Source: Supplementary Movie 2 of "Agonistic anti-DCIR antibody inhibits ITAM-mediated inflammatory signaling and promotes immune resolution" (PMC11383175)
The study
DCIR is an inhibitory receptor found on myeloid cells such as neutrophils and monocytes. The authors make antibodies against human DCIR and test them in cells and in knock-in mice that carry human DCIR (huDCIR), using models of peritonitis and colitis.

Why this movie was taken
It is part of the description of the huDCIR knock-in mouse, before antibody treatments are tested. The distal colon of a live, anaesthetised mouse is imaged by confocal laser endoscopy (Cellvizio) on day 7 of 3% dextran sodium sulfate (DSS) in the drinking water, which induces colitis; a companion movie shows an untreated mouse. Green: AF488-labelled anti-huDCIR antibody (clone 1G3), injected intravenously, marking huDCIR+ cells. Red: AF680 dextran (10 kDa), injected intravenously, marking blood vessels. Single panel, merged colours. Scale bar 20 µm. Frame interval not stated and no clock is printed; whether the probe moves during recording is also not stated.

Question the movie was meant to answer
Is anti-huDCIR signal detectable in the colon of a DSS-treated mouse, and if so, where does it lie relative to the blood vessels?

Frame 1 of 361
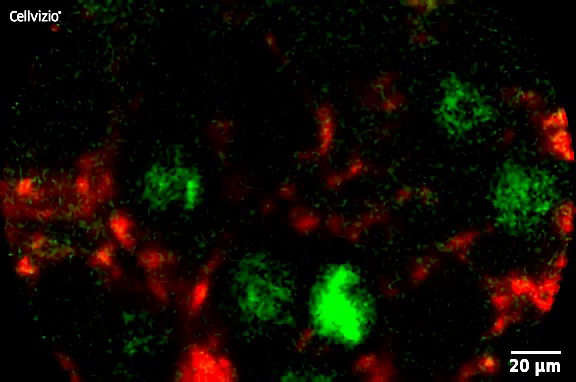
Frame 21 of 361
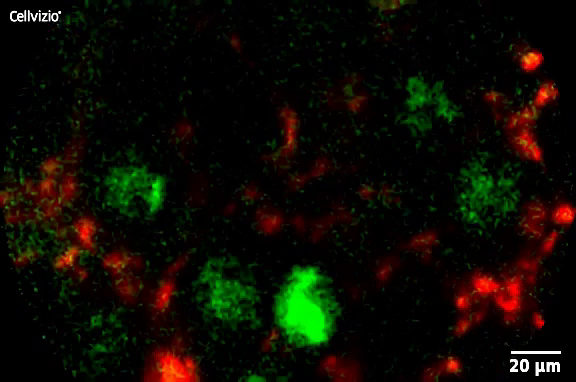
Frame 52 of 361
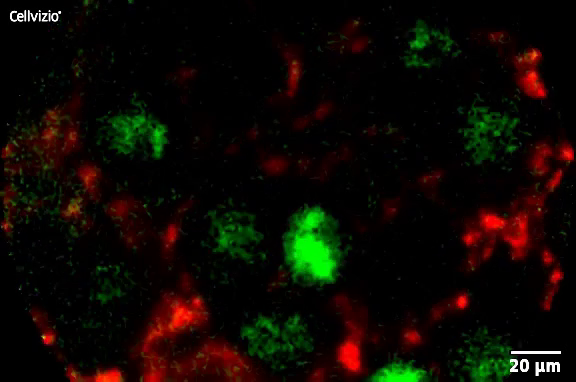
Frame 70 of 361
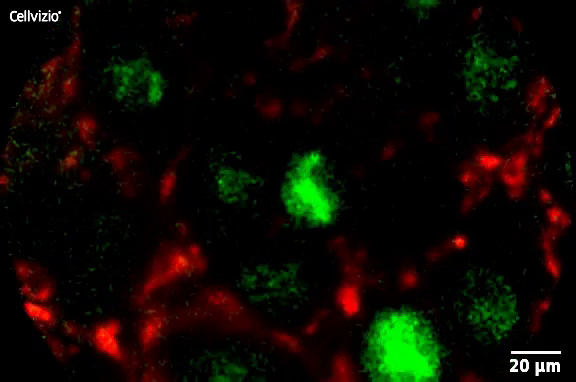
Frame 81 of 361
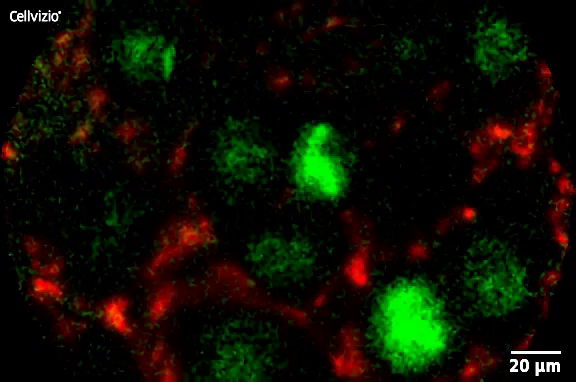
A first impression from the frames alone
Neighbouring compartments of similar size carry very different huDCIR signal. Seen: two islands reach saturation while neighbours of comparable outline, some about 30-45 µm away and with no detectable vessel between them, stay faint. The ranking survives field-wide brightness changes and movement across the field, so gain alone cannot explain it. Inference: if the islands are crypts, inflammation or barrier failure may be nearly all-or-none per crypt, as with a crypt abscess beside a largely uninvolved crypt. Unequal focal depth, antibody leakage or autofluorescent contents could give the same contrast.

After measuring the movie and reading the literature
Neighbouring inflamed gut crypts glow very unequally
In one field of one mouse with chemically induced colitis, 2 of 13 measured glowing crypt-like islands were far brighter than neighbours 30-40 µm away, which fits the patchy crypt involvement already known in colitis but could partly reflect imaging depth.

The test that would settle this, a z-stack through each island, cannot be run on single-plane movies, and one measurement points to depth for at least one faint island. With that limit, the observation stands and the interpretation needs narrowing.

During DSS colitis, neutrophils cross the epithelium and gather in crypt lumens, unevenly from crypt to crypt. I registered the 361 frames into one map of the strip the probe crossed. Of 13 measured islands, 2 (A and B) sit near saturation. All 3 close pairs containing one of them, 32-39 µm apart, differ at least 3.7-fold in display level, with the same order in every shared frame: 147 of 147, 108 of 108 and 72 of 72. The order also holds at the same central field position. Gain or vignetting alone cannot do this.

Several measurements cut against a strong reading. The bright islands are clipped, and the black level shifts, which exaggerates ratios. The other islands form a gradient, so "nearly all-or-none per crypt" is unsupported. One island is a ring, not a filled plug. Island g dims together with a nearby vessel (r = 0.97) while B does not, so its faintness may be depth or position. Faint islands are nevertheless as sharp-edged as bright ones, which argues against plain blur.

Unequal luminal load remains the best explanation, at about even odds. The naive movie shows no islands, though that mouse was imaged longer after antibody. With a neutrophil-elastase probe, the DSS 3F7 movie shows at least threefold differences among blobs in 12 of 25 frames. The isotype movie does so in only 1 of 23 frames, and the 9D9 and naive movies in none. So a related pattern repeats in 1 of 5 movies, and the antibody label itself was filmed in only one colitis mouse. Leaked antibody is open: no isotype-AF488 control exists, and i.v. fluorescein leaks into lumens. Cell identity and any barrier mechanism are untested.

The paper prints this field in Figure 4I and uneven NE680 crypts in Figure 7, without comment on crypt-to-crypt difference in the text I read. Its score table grades whole videos. Patchy involvement is ordinary: pathologists count the fraction of crypts with neutrophils, solitary crypt abscesses are described, and the nearest work already graded luminal elastase signal with this instrument in DSS mice.

Verdict: a real contrast in one mouse, already visible in the source figure, most likely ordinary patchy colitis, with depth unresolved.

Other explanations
1. Unequal focal depth, tilt or FOV position: about 0.28 as main cause, very likely for island g. For: g fades with a nearby vessel (r = 0.97, n = 152) while B stays bright; vessels also fade as they cross the field (stalk 118 to 60, knot 191 to 44). That co-fading may be depth, position in the field, or display; these were not separated. Against: faint islands have edges as sharp as bright ones, and the pairs 32-39 µm apart never swap order.

2. Free antibody leaked into damaged crypts: about 0.13. For: no isotype-AF488 control; PMC7070059 calls leakage of i.v. fluorescein into crypt lumen well documented. Against, weakly: red dextran does not fill islands (red 2.5-4.9 in A, B and most others), but it was injected two days before DSS began.

3. Autofluorescent contents or tdTomato in the green band: about 0.06. Mice carry IRES-tdTomato with huDCIR; whether the green band collects it is not stated, and it would still mark huDCIR+ cells. Naive lumens are dark, but an unlabelled DSS colon was not filmed.

4. Display clipping or black level alone: about 0.03. Both are real and distort ratios, but cannot set the same-frame order.

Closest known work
Nearest: PMC7070059 (opened in passages). Same: Cellvizio Dual Band imaging of DSS mouse colon, luminal neutrophil-elastase signal (NE680), scores that mix healthy and collapsed crypts. Differs: enzyme probe rather than anti-huDCIR; no neighbour-to-neighbour comparison in the passages read.

PMC12347990 (opened in passages): percentage of crypts with neutrophils in human UC; 16 of 30 patients were graded <50% and 7 of 30 <5% of crypts involved. Same: some crypts involved, others spared. Differs: human histology.

PMC10604212 (opened in passages): focal active colitis, from a solitary crypt abscess to several foci. Same principle; human, other causes.

PMC5803490 (opened in passages): mouse CLE methods with DSS; no load comparison seen. PMC2824706 (opened in passages): dye imaging of infiltrate, scored by area.

Left as new: only a rough in-vivo display of unequal anti-huDCIR signal in adjacent islands, in one animal, already visible in Figure 4I.

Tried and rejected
- First registration failed on a library argument; redone.
- Splices or repeats: none.
- Gain or vignetting as sole cause: rejected by same-frame and position-matched ranks.
- Numerical ratios as true load: rejected (clipping, additive black level).
- Two classes of island: not seen.
- Depth: not rejected. Edges argue against blur, but g tracks vessel fading at r = 0.97.
- Display rescaling when B enters: faint islands dip at frames 61-80 without a clear rebound when B leaves; not established.
- First NE680 blob rule failed its negative control (naive peaks up to 224) and was dropped, with the claim that rested on it. The replacement finds 4 blobs in 25 naive frames vs 129 in 25 DSS 3F7 frames.
- Earlier claim that the pattern repeats in two colitis movies: withdrawn; the isotype movie shows >=3x in 1 of 23 frames.

